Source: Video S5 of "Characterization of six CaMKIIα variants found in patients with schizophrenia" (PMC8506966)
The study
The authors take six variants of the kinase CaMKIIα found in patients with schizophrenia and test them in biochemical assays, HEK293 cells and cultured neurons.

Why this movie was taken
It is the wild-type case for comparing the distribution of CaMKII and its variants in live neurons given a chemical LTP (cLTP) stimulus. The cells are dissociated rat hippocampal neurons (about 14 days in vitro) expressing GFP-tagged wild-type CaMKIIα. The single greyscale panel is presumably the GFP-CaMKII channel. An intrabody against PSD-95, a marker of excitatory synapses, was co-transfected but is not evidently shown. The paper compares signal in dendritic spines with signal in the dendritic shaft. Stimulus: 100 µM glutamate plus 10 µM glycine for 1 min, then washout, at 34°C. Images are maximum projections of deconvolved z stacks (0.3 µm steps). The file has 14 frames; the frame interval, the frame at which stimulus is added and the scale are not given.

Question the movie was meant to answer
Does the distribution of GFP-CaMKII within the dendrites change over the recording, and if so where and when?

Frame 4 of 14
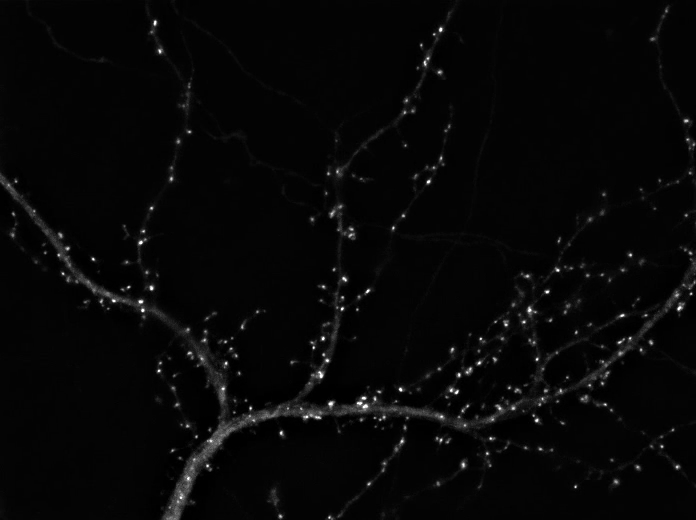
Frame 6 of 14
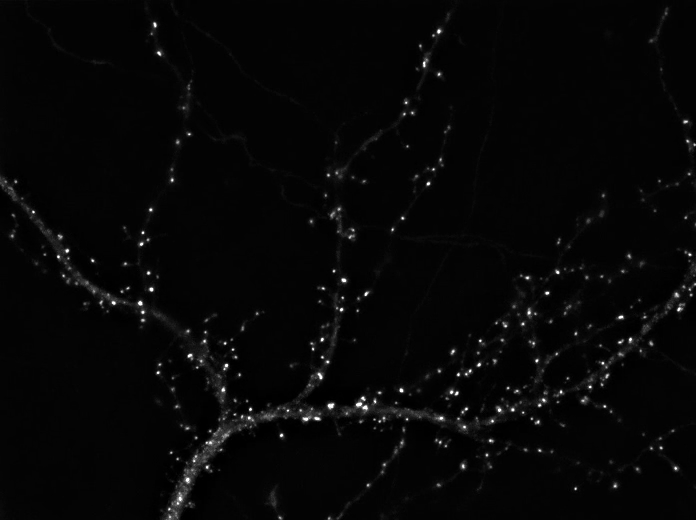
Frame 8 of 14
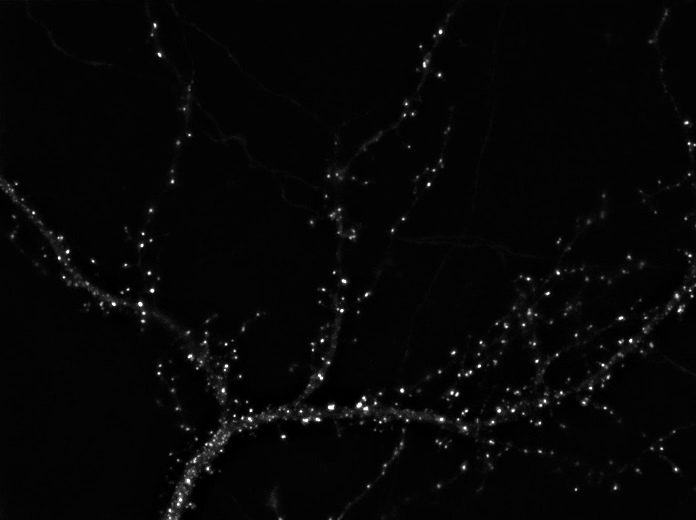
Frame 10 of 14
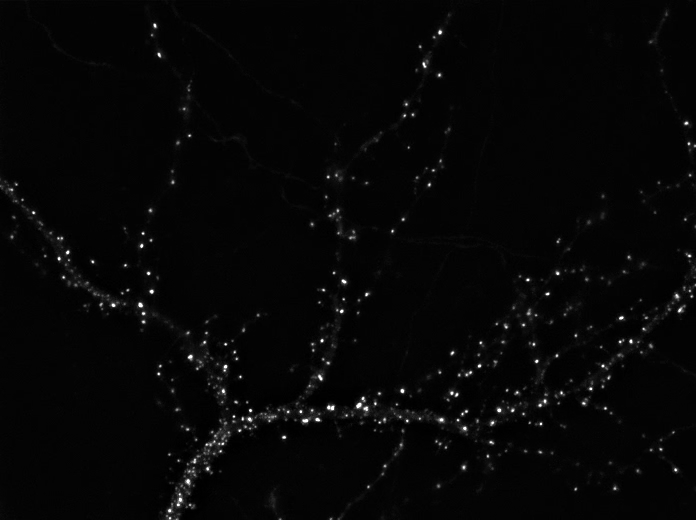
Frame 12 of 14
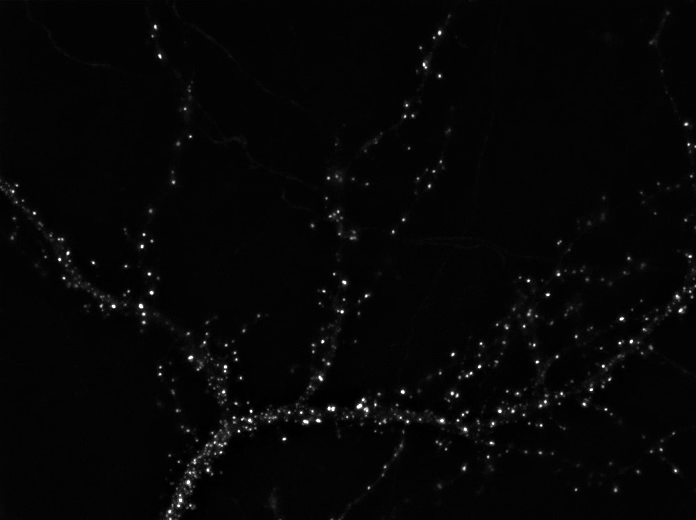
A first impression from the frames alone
Shaft clustering lags spine condensation and sweeps through the arbor unevenly. Seen: spine signal collapses into spots almost everywhere at frames 4-5. The shafts turn granular later: trunk and main branch by frame 6, distal left primary dendrite by frame 8, upper base of the middle branch only at frames 10-12. Known: activated CaMKII holoenzymes can self-associate, and GluN2B capture is a separate reaction. Inference: two trapping processes with different thresholds start from one stimulus, and the shaft process is paced by local kinase concentration, calcium, ATP or pH. Thickness alone does not give an obvious order, because dendrites of moderate calibre cluster at different times.

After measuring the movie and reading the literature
Kinase spots form later in dendrite shafts
In one filmed neuron given a glutamate pulse, the memory-related kinase CaMKII gathered in dendritic spines within about a frame, whereas fixed spots inside the dendrite shafts mostly built up a few frames later, and latest in one stretch of the left dendrite.

Activated CaMKII can be trapped at synapses by GluN2B, and holoenzymes can also stick to each other outside synapses. The first reader saw spines condense first and shafts turn granular later, in a regional order. What follows is one neuron; mechanism could not be tested, for want of a PSD-95 channel, separating mutants or a second wild-type movie.

The granularity is real. Trunk and main branch are smooth before stimulation; from frame 4 spots appear inside them and stay put. The R396st movie shows no discrete puncta in spine or shaft, only a small rise in texture.

The lag is real too. With one estimator, spines reach half at frame 4.1 (n=35) and shaft puncta at 6.1 (n=81), 70 of 81 later than the spine median. Artificial spots given a spine-like course and added to real shafts were recovered at 3.5-4.4, so poor visibility does not explain it. Onset is mixed: some shaft pattern exists at frame 4 in most segments, but the typical punctum is then only 6-7% formed, against 33% for spines.

The 'sweep' is weaker. The left mid/distal dendrite is late (8.2, n=16, against 6.0 in main and trunk at high contrast, p=0.008), but I chose that group after seeing it, and a cruder mask contaminated by spines showed no left delay and no middle-branch lag. The middle branch is not exceptionally late (5.9, n=8). Times scatter within single segments, so nothing travels in order, and neither brightness nor calibre predicts timing. That speaks against pacing by kinase concentration; calcium, ATP and pH are untested.

The likeliest explanation is fast synaptic capture plus slower extra-synaptic self-association. PMC8985225 already reports extra-synaptic clusters after glutamate and attributes them mainly to aggregation. The main rival is capture by shaft synapses or nonsynaptic receptor islands. R396st cannot decide, losing both assembly and GluN2B binding.

The source paper does not discuss shaft clusters and measures one time point as a spine/shaft ratio, though Figure 5A shows punctate shafts in four constructs and smooth ones in two.

The phenomenon is thus ordinary in kind. What remains is an unreported timing in one cell and a possibly late dendrite. A decisive test would image PSD-95 with GluN2B-binding-deficient and self-association-deficient mutants, at known intervals in many cells.

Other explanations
1. Shaft synapses, stubby spines or nonsynaptic NMDA-receptor islands capturing CaMKII through GluN2B. For: all 48 sampled islands labelled for CaMKII and islands increase on depolarisation (PMC4672205); glutamate-induced clusters colocalise with synapsin at DIV 11 (PMC11039796); R396st does not bind GluN2B. Against: puncta fill the interior of a thick trunk, though a maximum projection includes its upper and lower surfaces. Untested without PSD-95. About 30%.

2. Detection effect (puncta seen only once the diffuse pool falls). Against: injected spine-like spots are recovered at 3.5-4.4, not 5.6-8.2; shaft half-time is unrelated to final contrast (rho 0.00). For: a check found final amplitude related to half-time (rho -0.40), and the low-contrast middle branch looks later to the eye than it measures. Less than 5% as sole cause of the lag.

3. Spine heads overlying the shaft. They bias shafts early, so they dilute the lag, and they made the regional ranking method-dependent. They cannot explain trunk puncta.

4. Bleaching, noise, deconvolution or compression. Against: persistent positions and no puncta in R396st as its signal halves. Less than 5%.

5. Organelle exclusion or swelling. Fits R396st's dark holes, not bright fixed puncta.

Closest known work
Nearest, opened: PMC8985225, CaMKII α/β in dissociated hippocampal neurons, 100 µM glutamate for 5 min, PSD-95 and gephyrin labelled: extra-synaptic clusters and synaptic enrichment both rise; aggregation judged more important outside synapses. Same: shaft clusters and the two-mechanism reading. Left as new here: the relative timing in one arbor after a 1 min stimulus, and one late dendrite (one cell).

Also opened: PMC11039796, CaMKII clusters by 3 but not 1 min of glutamate, colocalised with synapsin, fixed cells; PMC4672205, nonsynaptic receptor islands containing CaMKII; PMC9775128, review of aggregation in ischaemia; PMC12236485, full-length monomers bind GluN2B and accumulate at synapses, truncated monomers do not.

Not opened: Hudmon 2005, Vest 2009, Dosemeci 2000, Buonarati 2020 (cited by these); a time course may already be there. A search for propagating accumulation returned no match.

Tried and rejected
- My first draft said that shafts start with spines and merely grow more slowly. Punctum-level data went against it (6-7% formed at frame 4 against 33%), so it is narrowed to 'some start together, most later'.
- First granularity measure: masks left as little as 5% of narrow dendrites, and printed half-times are one frame too high; its trend of brightness against half-time (rho 0.56, p 0.06) vanished in cleaner windows.
- Whole-image shaft mask: spine contamination; its figure's axis is one frame late.
- First strict-punctum script crashed; rerun complete in a check.
- Directional sweep: rejected.
- mmc7 'main2' and 'mid' were off the dendrite or nearly all masked; not used.

